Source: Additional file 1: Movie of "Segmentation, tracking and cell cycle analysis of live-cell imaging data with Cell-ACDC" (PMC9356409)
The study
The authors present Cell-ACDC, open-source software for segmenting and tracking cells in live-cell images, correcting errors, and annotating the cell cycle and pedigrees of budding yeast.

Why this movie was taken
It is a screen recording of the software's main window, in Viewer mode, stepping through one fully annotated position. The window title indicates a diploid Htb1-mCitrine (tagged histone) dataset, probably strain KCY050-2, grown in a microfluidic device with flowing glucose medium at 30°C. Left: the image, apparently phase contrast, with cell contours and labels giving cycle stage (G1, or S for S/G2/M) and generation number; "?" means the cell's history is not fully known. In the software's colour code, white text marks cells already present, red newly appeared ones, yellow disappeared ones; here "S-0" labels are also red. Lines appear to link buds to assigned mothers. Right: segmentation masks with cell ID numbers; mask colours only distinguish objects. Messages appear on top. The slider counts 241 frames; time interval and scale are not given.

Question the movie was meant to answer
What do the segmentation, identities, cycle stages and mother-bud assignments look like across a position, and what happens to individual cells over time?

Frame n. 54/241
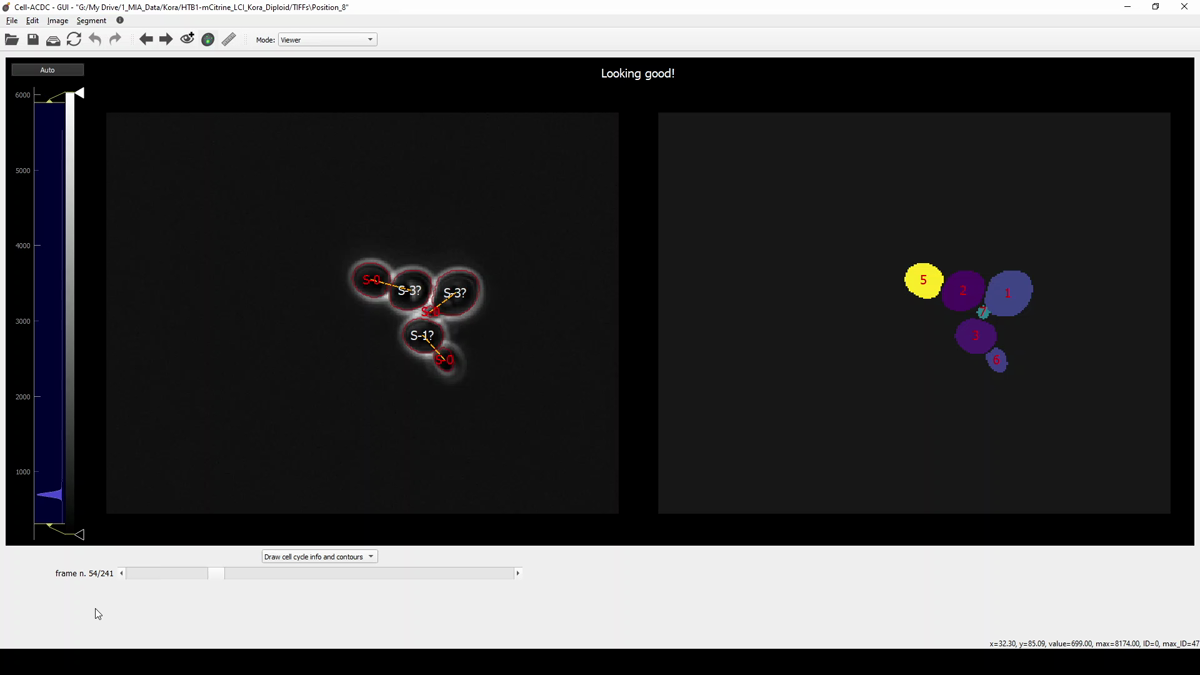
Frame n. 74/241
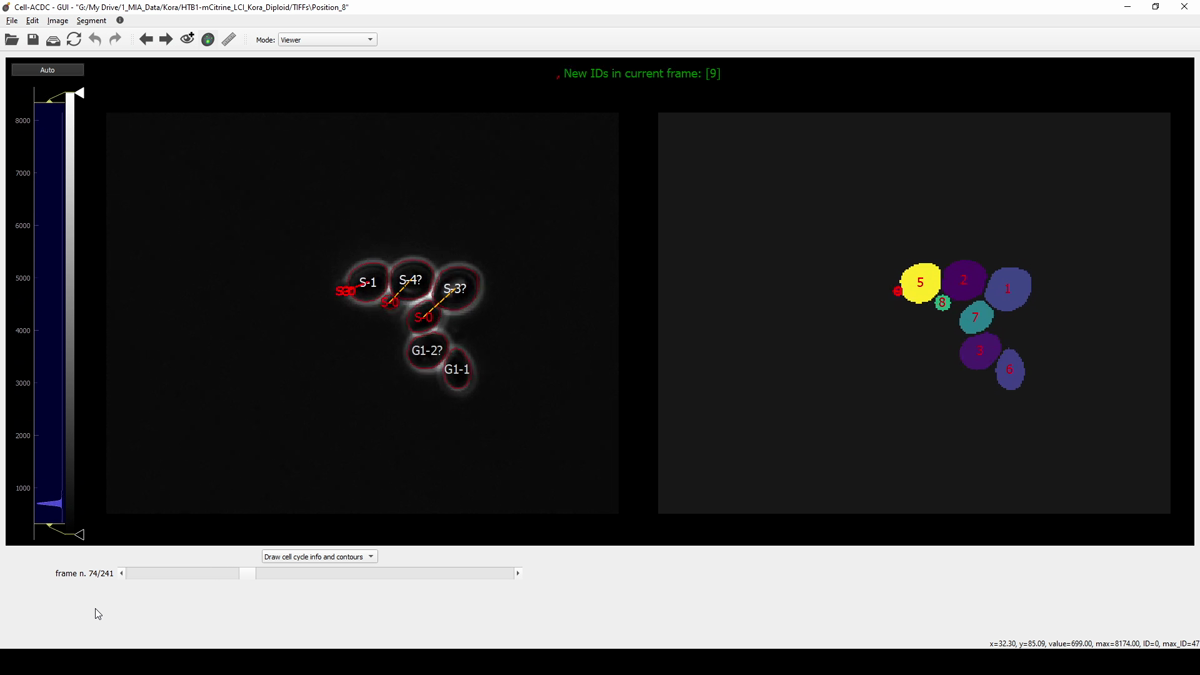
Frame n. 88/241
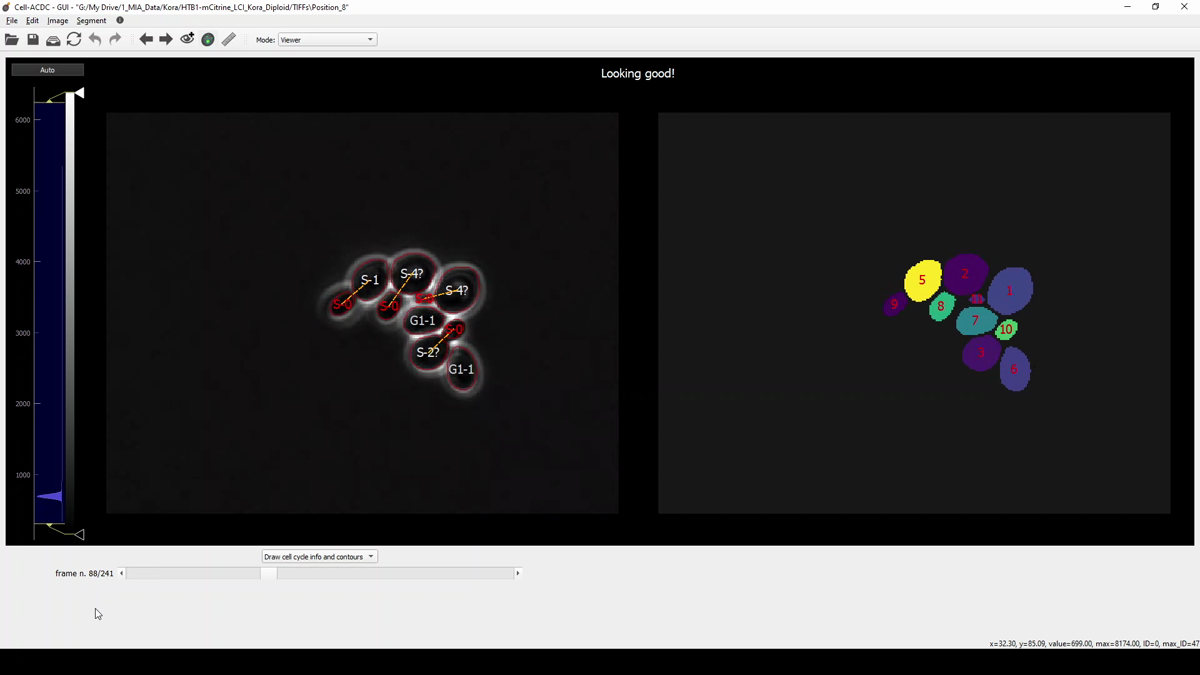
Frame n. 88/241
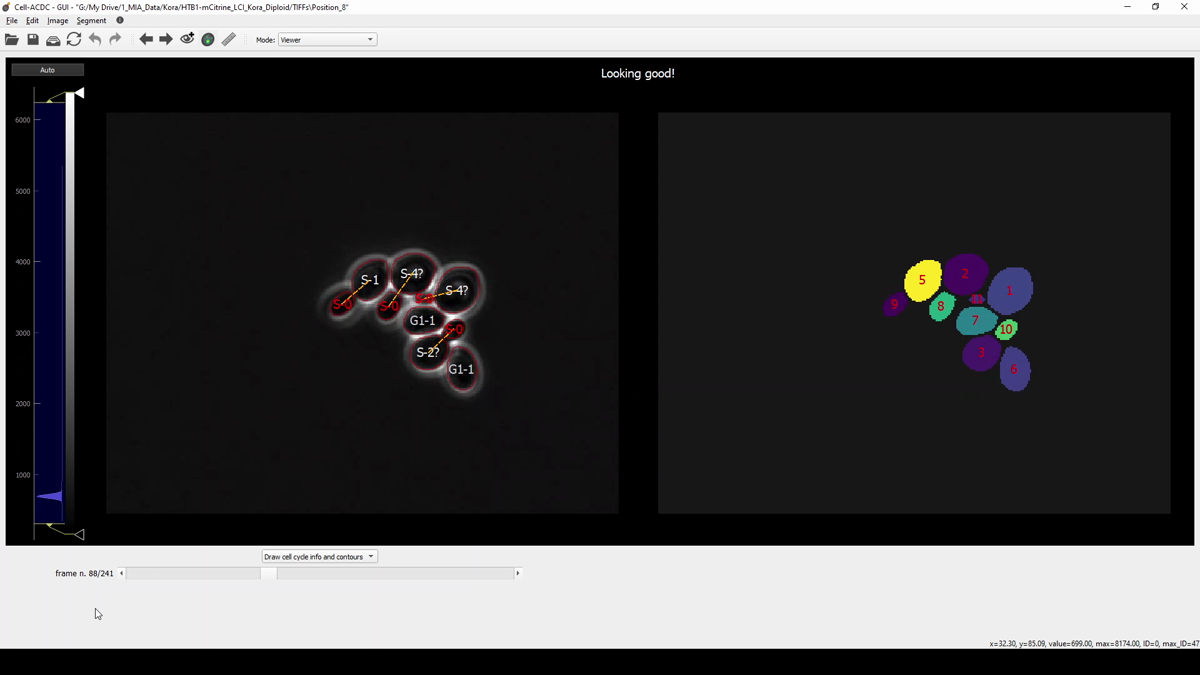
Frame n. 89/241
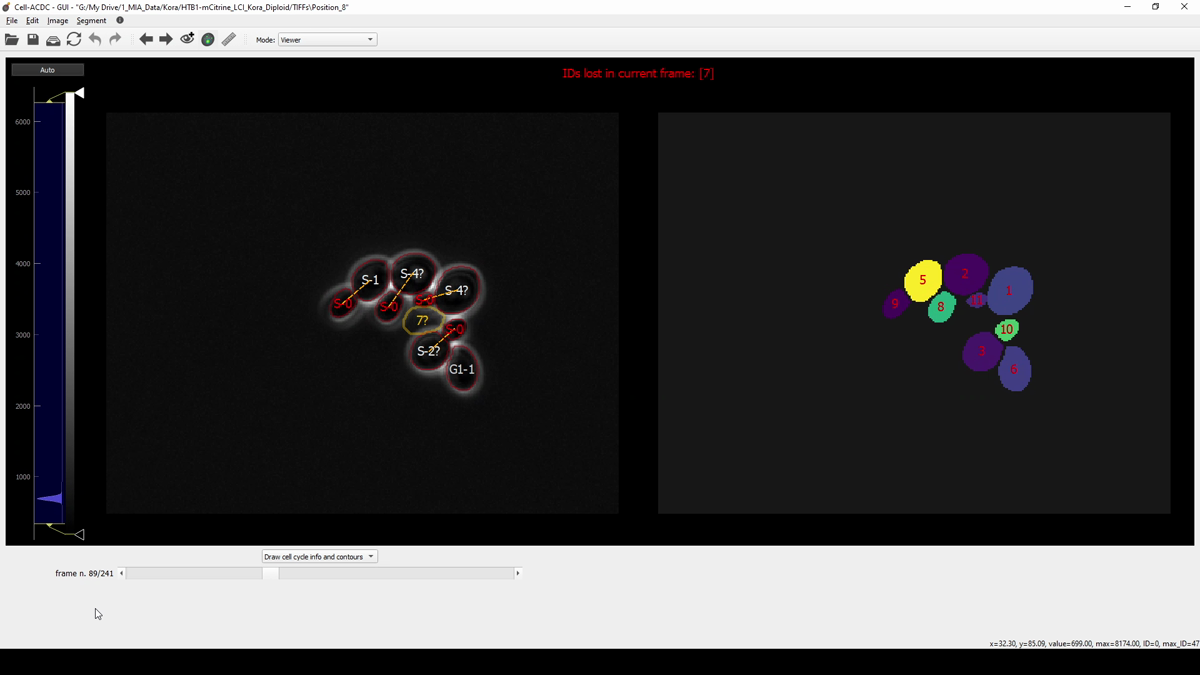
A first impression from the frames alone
Successive daughters of one mother pass Start faster and faster while her budded phases lengthen. From the annotations, first G1 of cell 3's daughters falls in birth order: 6 about 53 frames, 10 about 43, 14 about 21, 24 about 9. Cell 3's budded phase rises over the same series (about 25, 27, 34, 39) and her own G1 falls slightly (about 11, 10, 9, 6). Bud emergence to the daughter's own first bud also shortens, about 78, 70, 55 and 48 frames, and this total does not depend on when division was scored. A fixed daughter-specific delay does not predict a monotonic trend. Possible inferences: a slow-Start state in this lineage that decays, inherited factors partitioned less to later daughters, or more growth completed before separation. It is one lineage with four daughters; mother 5's daughters (about 20, 31, 25) do not show it, so chance is possible.

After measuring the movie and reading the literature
First two daughters of one yeast mother lag
In one yeast mother followed through four births, each daughter made her own first bud sooner than the sister before (4 of 4 in order), but the only other mother with several followed daughters shows no such trend, so chance or a slow first daughter remain possible.

The deciding test, birth order across many mothers, cannot be run. Two mothers here have three or more daughters followed to a first bud: cell 3 shows the trend in 4 of 4 daughters, cell 5 shows none (45, 48, 50 frames from bud to own bud).

The timings themselves are right. With the slider read from the pixels and labels followed, daughters 6, 10, 14 and 24 spend 53, 43, 21 and 9 frames in first G1. Their mother's budded phases run 25, 27, 34, 39 and her G1s 11, 10, 9, 6. Bud emergence to own bud takes 78, 70, 55 and 48.

Set beside the colony, the later two daughters are close to usual rather than fast. Five completed daughters of other mothers took 43-50 frames. What stands out is the slow start of 6 and 10. But completed daughters are a biased yardstick: 16 was unbudded at 60 frames when it was lost, and 22 took 52-68. Keeping unfinished cells in the comparison, cell 3's daughters do not differ from outsiders (4 v 19, p = 0.18-0.27).

Part of the G1 trend lies in where division is put. The four buds grow alike, about 580-680 px at 25 frames, while division is labelled later each time. That covers 14 of the 44 frames lost from G1. Phase contrast cannot show if those divisions are truly late. Birth area hardly changes, so larger newborns are not enough.

The family has longer budded phases (33.9 v 23.6 frames; per mother p = 0.019). Cell 6 swells for about 73 frames before budding again at 222, and 17 is still unbudded then. This hints at a family-wide disturbance. A rival is that first daughters of young mothers are slow (10 v 16, p = 0.02-0.04), though it was picked after looking, and mother 5 and daughter 10 do not fit.

Parentage of 24 is weaker than the movie suggests. Figure 2F appears to show this bud first paired with 17 and moved to 3, and Figure 1C lists bud 24's times under cell 17. Bud 39 is sound: it is still on 24 and larger at frame 222. Without 24 the order is 53, 43, 21.

No figure or passage read plots G1 by birth order, and no match was found. The nearest opened paper, PMC2756959, ties daughter G1 to birth size. Seen: an ordered series in one mother. Untested: cause, mechanism and repeat.

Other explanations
1. Chance ordering and selection after looking, about 30%. One strict order in 24 by luck. For: mother 5 shows none; censored comparison is not significant.
2. First daughter of a young mother is slow, about 20%. Additional file 6 seems to show cell 3 as a bud of cell 2 (S-0?), so 6 would be its first daughter (inference). First daughters 6, 16, 17, 20, 22 all took over 50 frames; 9 took 45. First (n = 10) against later (n = 16): p = 0.02-0.04; without cell 3's daughters p = 0.04-0.05. Chosen after looking, family-linked, and 10 (second-born, 70) and mother 5 do not fit.
3. Annotation error, about 10% for the whole trend. Fig. 2F shows a bud moved from a lower cell (S-1) to an upper one (G1-4? to S-4?); its labels match bud 24 with 17 and 3 (inference). Fig. 1C gives cell 17 emergence 156 and division 195, which in counts from zero are bud 24's times, and gives 37 emergence 218 where the movie has 202. If 24 were 17's, only 53/43/21 remain. For the labels: bud 39 is still on 24 and much larger at frame 222, so it is a real bud.
4. Larger newborns: birth area hardly rises; not sufficient. In non-family daughters G1 does fall with birth area (rho = -0.83, n = 6).
5. Colony-wide speeding up: not seen (rho = +0.49, p = 0.33, n = 6). Area at first bud does fall with time in the colony (rho = -0.62, n = 10), possibly from crowding.
6. Censoring: a G1 over 9 frames in 24 could not be completed in this movie.

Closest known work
Nearest opened: PMC2756959 (selected passages), daughter G1 and size control in budding yeast. Same: smaller newborns wait longer. Differs: the passages read do not treat birth order, and birth size barely changes here.
PMC7598927 (opened, selected passages): model in which daughters of old mothers are disadvantaged. Same: lineage position matters. Differs: opposite direction, lifespan, simulated.
PMC8270936 (opened, one Methods passage): earlier histone study; 3-minute images there in another medium, so 3 min per frame here is only likely.
PMC6744273 and PMC4635334 (abstracts only): G1 arrest or aggregates in ageing mothers.
Left as new: only the ordered series in one young mother. The search covered titles and abstracts of open papers, so absence is weak evidence.

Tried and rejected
Counting clock steps by image difference overcounted (225 for 205) and was replaced. Two mask segmentations split cells at red labels; the third is usable except for 17 before frame 125 and after 202. The first contrast (78 and 70 against completed outsiders only) was too strong, because unfinished slow daughters were left out; kept with censoring it is not significant. Birth size and colony-wide speeding up do not account for the order. Some division times in comparison cells may be 1-3 frames out, and one budded phase of mother 5 was corrected from 18 to 21.

